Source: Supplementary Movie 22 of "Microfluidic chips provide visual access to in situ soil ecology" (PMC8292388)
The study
The authors let microbes from natural soil colonise transparent silicone (PDMS) and glass chips with pore-like channels about 7 µm high, and study how pore filling, channel shape and fungal hyphae relate to microbial dispersal.

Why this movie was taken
It looks at bacteria, a fungal hypha, water and air together in one channel. The chip was initially air-filled and was incubated with lawn soil in the laboratory (Experiment 3). The channels in this section are straight, 10 µm wide and 400 µm long, alternating with diamond-shaped widenings 140 µm wide. Imaging is bright-field on an inverted microscope, without fluorescent markers. The microscope view is on the right; on the left is a fixed drawing with a colour key: chip (grey), air (pale yellow), water (blue), hypha (orange), bacteria (dark red). These colours apply only to the drawing. The position viewed differs between the first and last frames. Scale bar 10 µm; no clock is printed and the frame interval is not stated.

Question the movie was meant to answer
How are bacteria distributed, and how do they move, in a channel that contains a hypha, water and air?

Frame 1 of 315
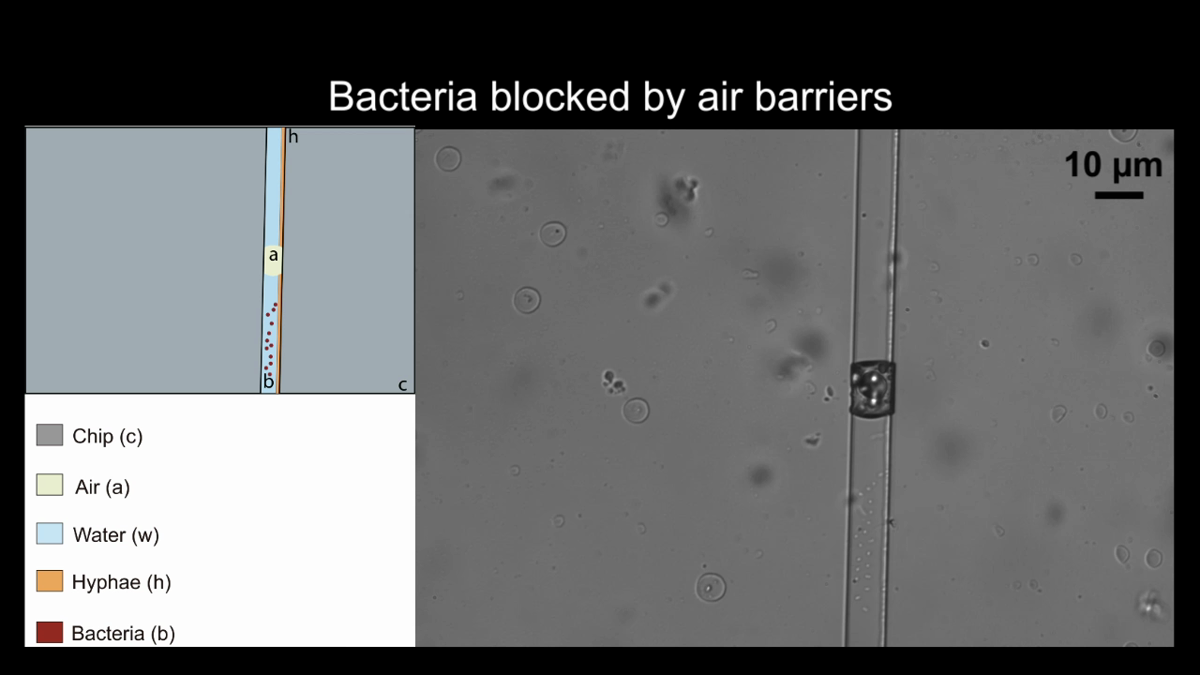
This is a miniature soil pore, where bacteria can travel only as far as the liquid takes them. The straight channel holds water, a trapped air pocket and, along one wall, a fungal hypha seen as a thin strand. Soil bacteria swim or drift through water, but a meniscus holds them back by surface tension. In other work, hyphae growing into air-filled pores bring in water, and the liquid film on their surface can carry bacteria across gaps [PMC13637486]. The experiment asks whether the air acts as a barrier or the hypha provides a way past it.

At the start, the water is split in two by an air pocket about 11 µm long that spans nearly the whole channel, its strongly refracting edges marking the menisci. About twenty bacteria, seen as tiny bright dots, are strung out through the water on one side. The foremost lies beside the hypha about 12 µm from the meniscus; a faint rod-shaped body, 2–3 µm long, lies only about 4 µm from it and may also be a bacterium. About 40 µm of water is in view beyond the pocket and no comparable group is visible there, which fits a blocked passage, though these cells may simply not have arrived yet. The hypha runs past the air, but any film there is too thin to resolve. One frame cannot show whether the cells are swimming; the round bodies outside the channel are not in this water path.

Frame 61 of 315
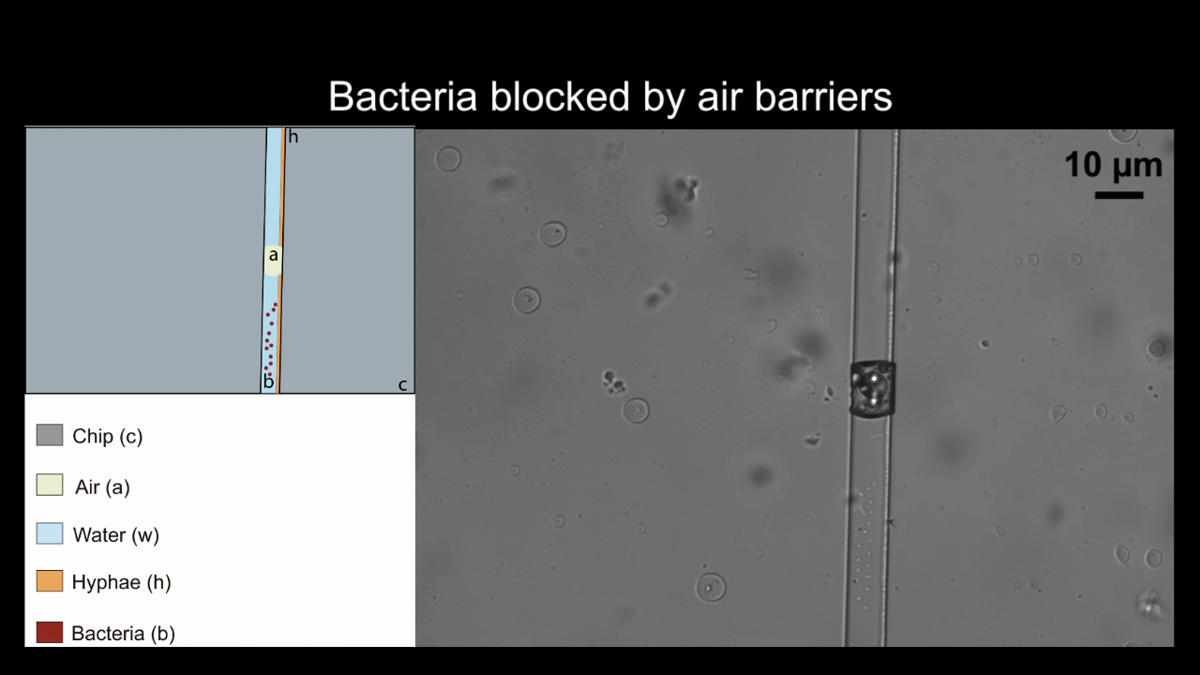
One bacterium leaves the front of the group and explores the empty water up to the air barrier, while its neighbours stay where they are. From about frame 30 it sets off from beside the hypha and crosses the channel on a steady diagonal path, reaching the opposite wall about 4.5 µm from the meniscus by frame 59. A path that keeps its direction for more than 8 µm suggests active swimming. A current is unlikely, because the pocket closing this compartment does not move at all. Without a known frame interval, no speed can be given.

The other twenty or so cells wobble about fixed points by a few tenths of a micrometre, with no shared drift. That is too little for free cells beside such a traveller, so they are probably attached to the glass or silicone or held in slime; in other work, bacteria adhering to glass show just such confined Brownian motion [PMC5491521].

The air pocket keeps its length and both menisci, so it is neither dissolving nor being pushed along; capillary forces probably pin it in this narrow channel. No bacteria appear beyond it or along the hypha. The barrier remains intact, and one cell has now come close to it without touching it.

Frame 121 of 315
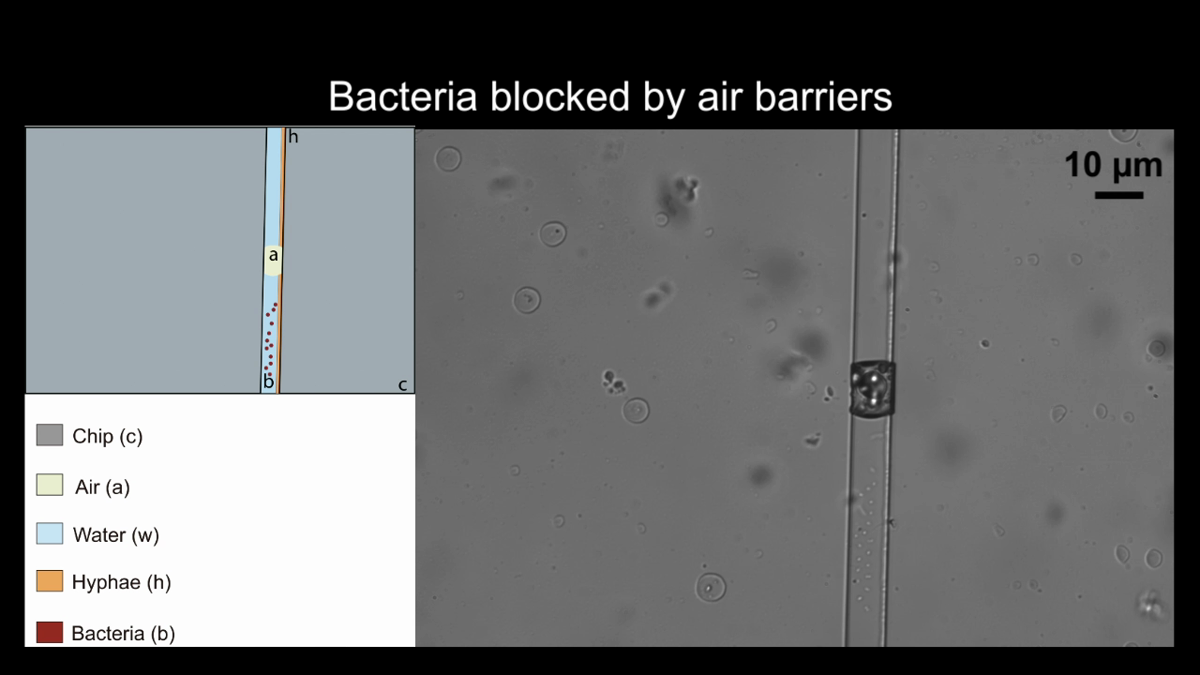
The roaming bacterium turns back from the air barrier and returns toward its group. After its closest approach it retraces its path away from the opposite wall, lingers about 7–8 µm from the meniscus until roughly frame 104, then crosses diagonally back toward the hypha's side. By the end it is about 11 µm from the meniscus and 3 µm ahead of the attached cells. The reversal and the long pause fit a cell that swims in bouts, or one slowed by contact with a channel surface. Turning back before reaching the water's edge gives no sign that it was drawn to the air.

The rest of the group still wobbles in place, which supports attachment rather than free drift. The faint rod-shaped body about 4 µm from the meniscus also holds its place, so if it is a bacterium it is probably stuck to a channel surface.

The air pocket is unchanged and no cells appear beyond it or along the hypha, so there is still no visible hyphal bypass.

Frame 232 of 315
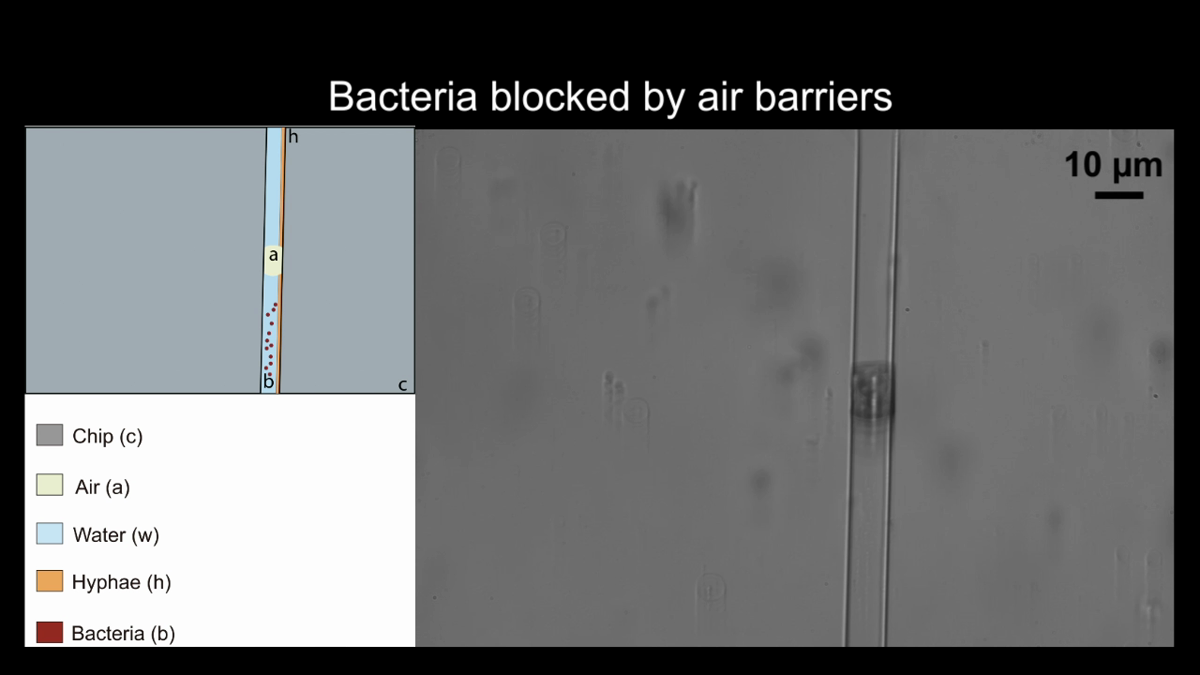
Until about frame 230 the bacteria keep the same arrangement: the attached cells stay in place while a roaming cell moves to and fro between them and the air. It first swims back to the front of the group by about frame 129, some 14 µm from the meniscus, then heads out again about 3 µm within a few frames. It fades around frames 150–170, probably by leaving the plane of focus within the 7 µm deep channel. A faint cell, probably the same one, then wanders 9–13 µm from the meniscus. None comes nearer to the air than before, and nothing moves in the roughly 40 µm of water in view beyond the pocket, which stays unchanged.

In the last two frames the chip itself is moved along the channel axis. The pocket and the bodies outside the channel are smeared in the same direction, while fixed specks in the optics stay sharp, so the streak trailing from the pocket is not air advancing or a meniscus giving way. The bacteria have not swum off or been flushed out; they are drawn into faint streaks where the group was. The hypha's fine texture is lost too, so traffic along its surface cannot be judged in this blur.

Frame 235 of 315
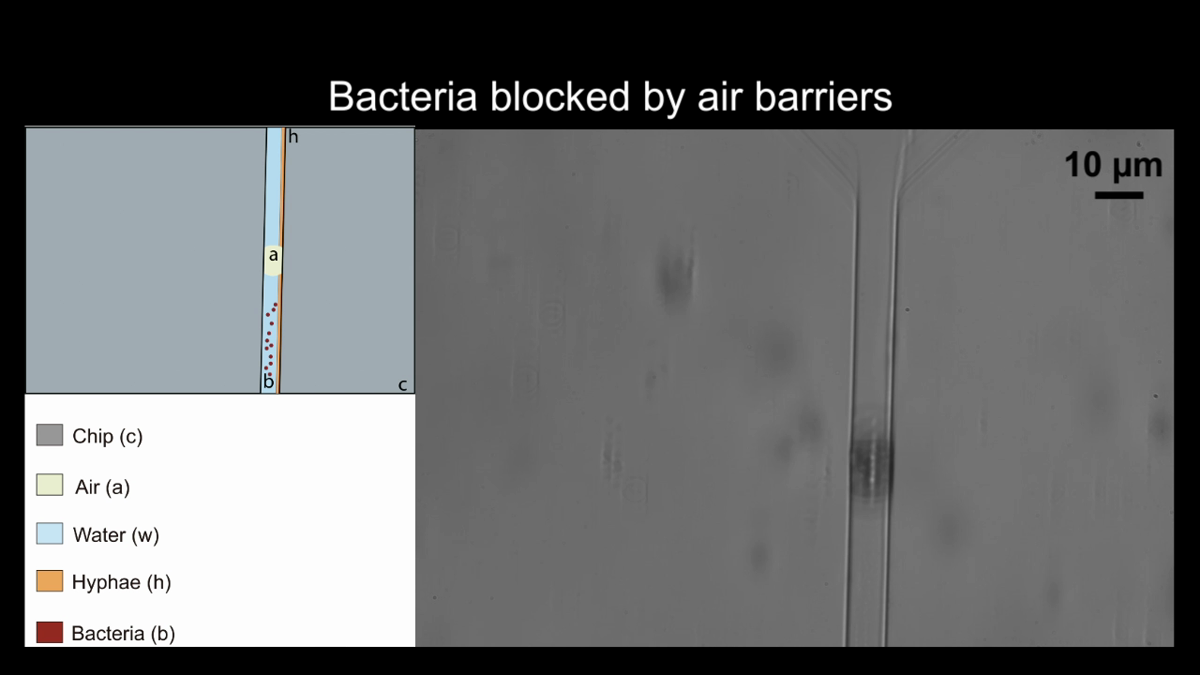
The channel with its pinned air pocket is still being carried through the view, so neither water nor air has visibly shifted: the pocket and the bodies outside the channel have all moved about 15 µm together. The pocket still spans the channel at roughly its earlier length, so the barrier appears to have held.

The move reveals where the far water compartment leads. About 50 µm beyond the pocket, the channel opens into what is probably one of the diamond-shaped widenings. A thin strand on the hypha's side runs out of the mouth, diverging from the flaring wall, and is probably the hypha continuing into the wider pore. If so, it links both sides of the air pocket, and a continuous water film on it could serve as a bypass.

No bacteria can be made out in this far stretch. Its first 40 µm or so was already free of them in the earlier still view; for the newly revealed part near the mouth, motion blur would hide such small cells.

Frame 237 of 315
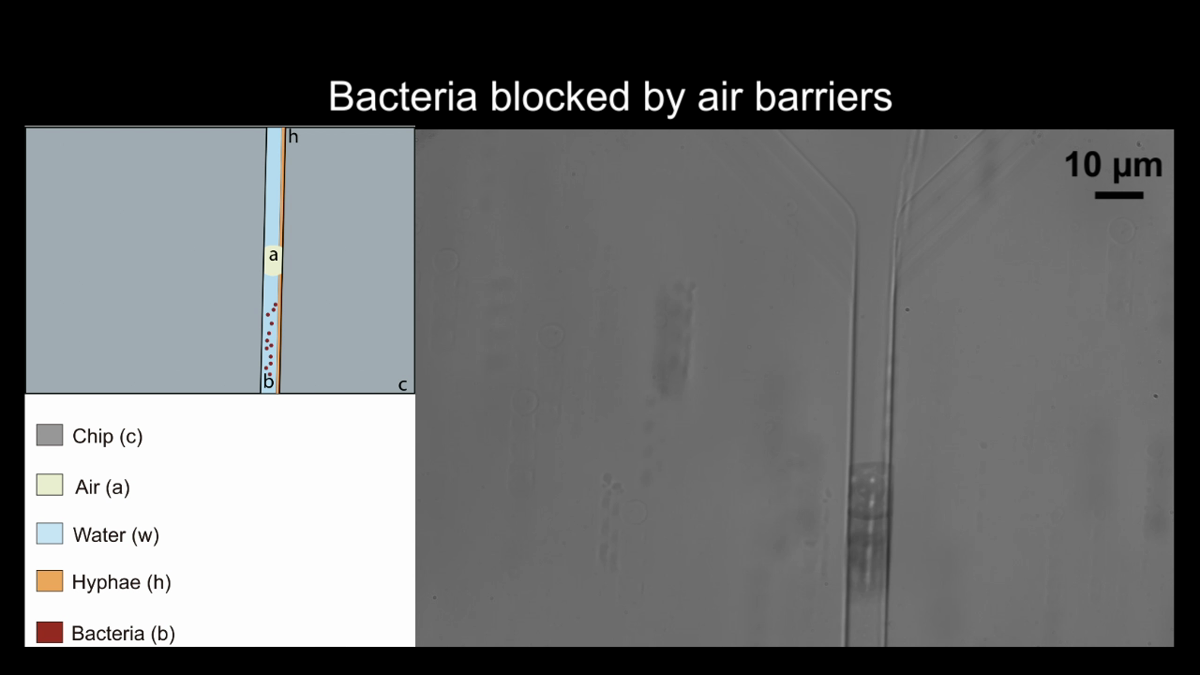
The air pocket still divides the water: it is pinned about 50 µm short of the widening, and for part of this interval both curved menisci are sharp, about 11 µm apart. The shadowy second pocket on the bacterial side is not new air, because the bodies outside the channel are drawn out the same way by the continuing chip movement.

The hypha now shows more clearly as a strand with two edges, about 2 µm wide, leaving the channel beside its wall and entering the widening. This supports the earlier suggestion that it links the two water compartments. A path is therefore present, but no water film or travelling bacterium is visible along it.

Small bright spots inside the pocket move with it, so they are probably droplets left on the channel surfaces or refraction, not demonstrably bacteria. No cells stand out in the far water, though residual blur could hide them, and the bacterial group is hidden by the pocket's smear and is being carried out of view.

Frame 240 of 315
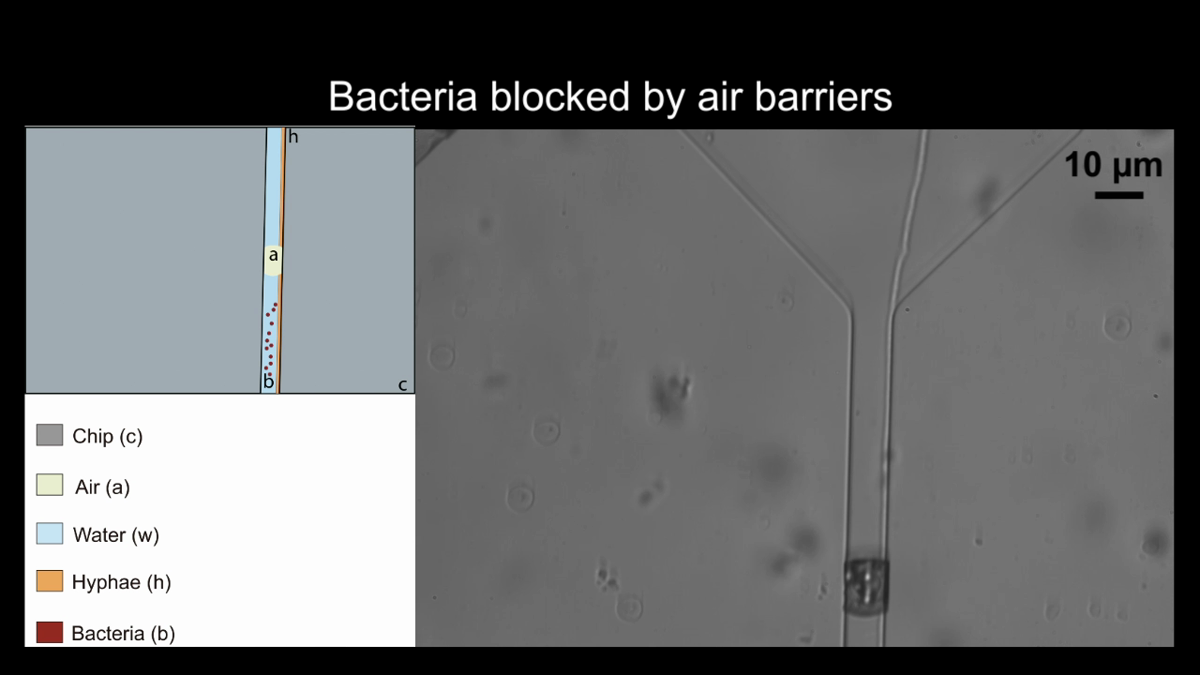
The air pocket still separates bacteria-bearing water from water with no visible group of cells. As the view nearly settles, the pocket spans the channel at about 11–12 µm long, still roughly 50 µm from the widening. It has therefore kept both its size and its place while the chip was moved, which fits capillary pinning.

No group of bright bacterial dots like the one on the near side appears in the far stretch. The hypha's fine beading is still smoothed away by the movement, however, so small cells would be blurred too and this view adds little to the earlier, sharper one. The near-side group is now out of view.

The hypha is confirmed as a slightly bent strand extending more than 35 µm into the widening. An out-of-focus thickening about 20 µm beyond the pocket, present since the start, could be hyphal texture or attached material. The hypha thus offers a physical bridge, but no visible bacterial traffic, perhaps because its water film is too thin or broken.

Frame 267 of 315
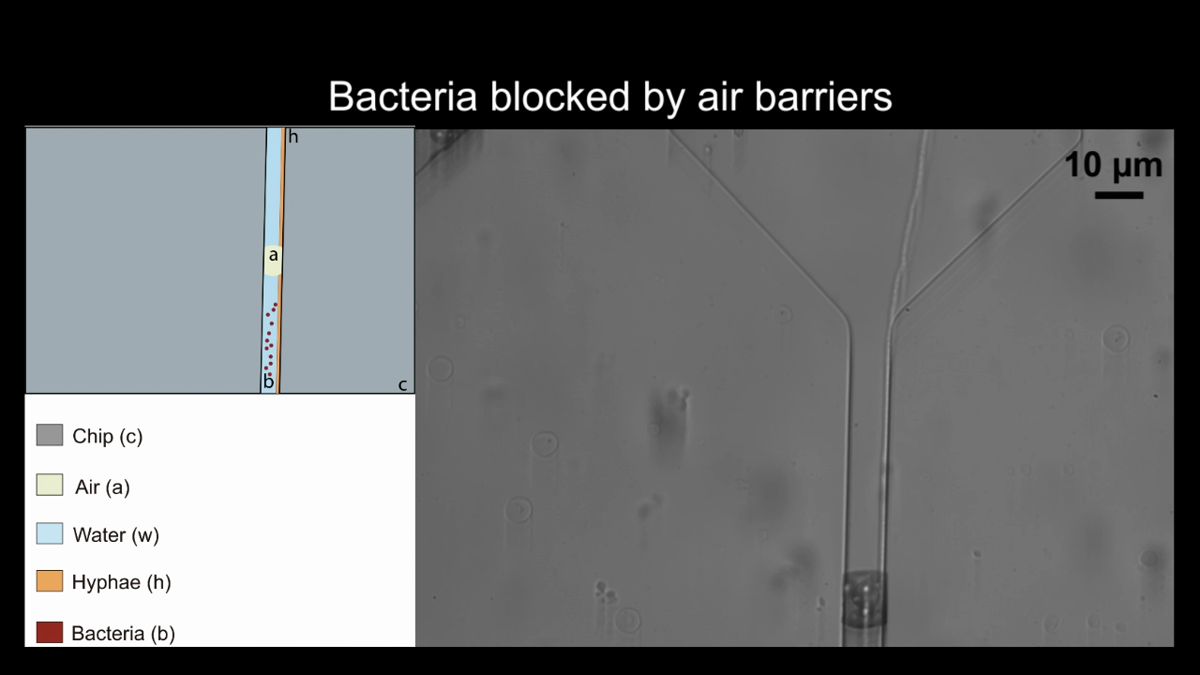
The air pocket still blocks the channel, and the water beyond it still holds no visible bacterial group. For part of this interval the view was still and sharp enough to show dots like those on the near side. This makes their absence here firmer than before, although the near-side group remains out of view. One dark speck, roughly 1 µm wide and about 30 µm beyond the pocket, keeps its place without jittering; it is probably a stuck particle or cell, not a swimmer.

The hypha shows a beaded texture along the wall, probably vacuoles or lipid droplets inside it, though small attached bacteria cannot be excluded. The beads do not visibly travel, so they give no evidence of cells moving along a film. The thickening about 20 µm beyond the pocket also stays put.

Bright, rounded bodies hold their places inside the pocket, favouring droplets clinging to its surfaces, perhaps condensation. The final blurring reflects renewed chip movement, not a weakening meniscus.

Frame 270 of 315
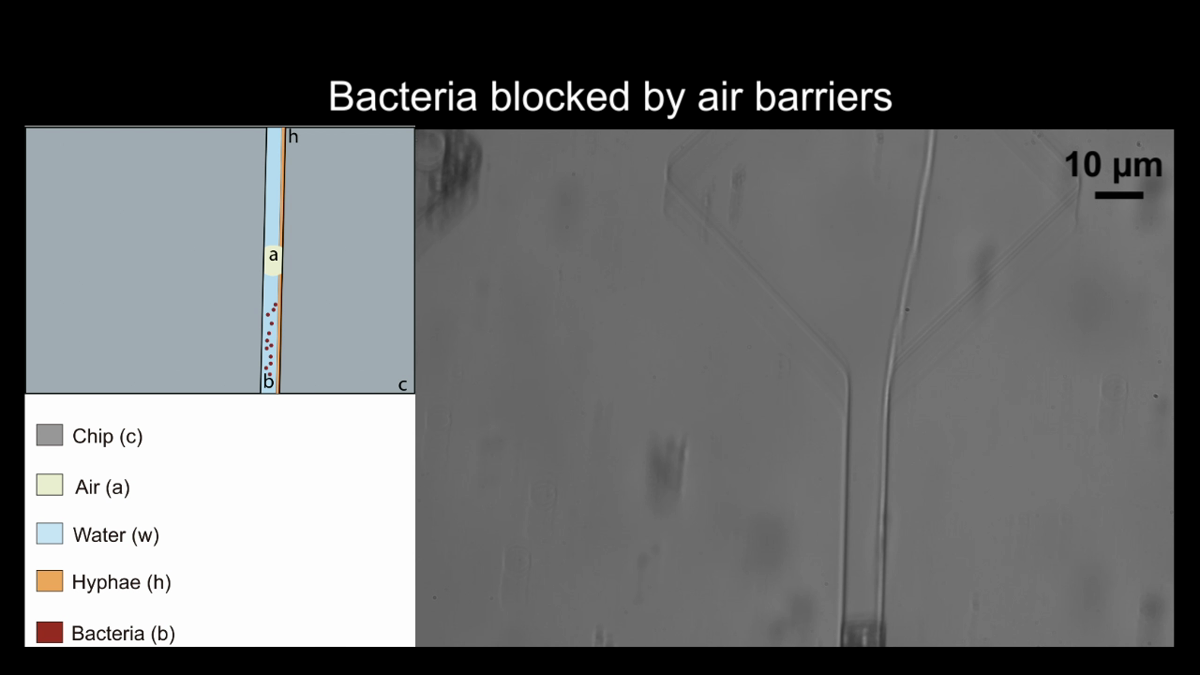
The air barrier shows no sign of giving way: the pocket's far meniscus is still about 50 µm from the channel mouth, although the chip has moved about 11 µm along the channel axis. The pocket is leaving the view, so only this meniscus, not its length, can still be checked.

More of the wider pore is now in view, and its flaring walls turn back inward, confirming the suspected diamond-shaped widening. The hypha crosses at least 50 µm of it as one unbranched strand. It leaves the wall and holds nearly its channel direction, so its tip probably kept growing forward once the wall bent away, as growing hyphae do in other microchannel work. It thus physically links the channel with the larger pore.

No bacterial group appears in the channel or the widening, but movement again blurs small cells. The hypha's smoother look is this blur too, so its surface traffic cannot be judged here.

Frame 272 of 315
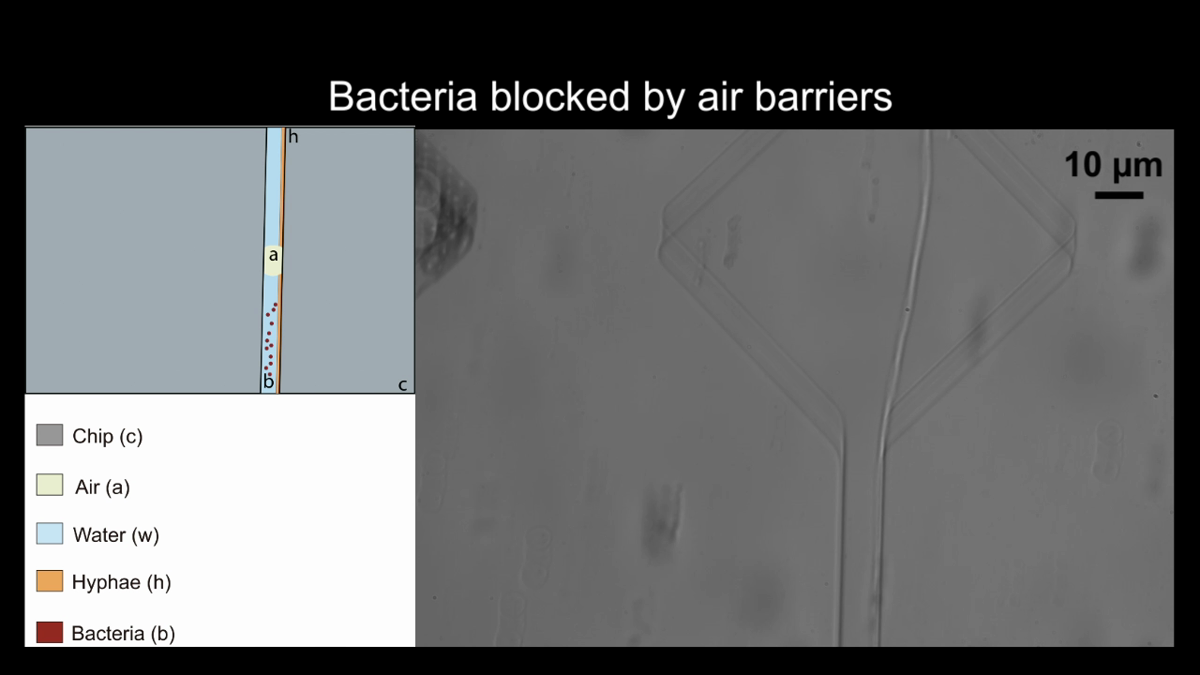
The hypha continues through the widening as one unbranched strand, now visible for about 65 µm from the mouth, and approaches the inward-sloping far wall. This extra length is not growth: the chip is still being moved, and both pores shift together by roughly 10–15 µm. The doubled walls are the same movement, not new boundaries.

This pore is probably water-filled, since its walls refract only weakly and no meniscus crosses the visible part. The neighbouring widening looks different: its dark texture and rounded bodies resemble the droplet-lined air pocket, so it probably still holds air. If so, pores of the same shape about 40 µm apart have filled unevenly. A hypha could have helped draw water into this one, but the filling itself was not seen.

No bacterial group is apparent here, though movement still hides small cells. A dark speck on the hypha stays fixed in the view while the chip shifts, so it is not a bacterium. The air pocket has left the view, so the barrier cannot be checked.

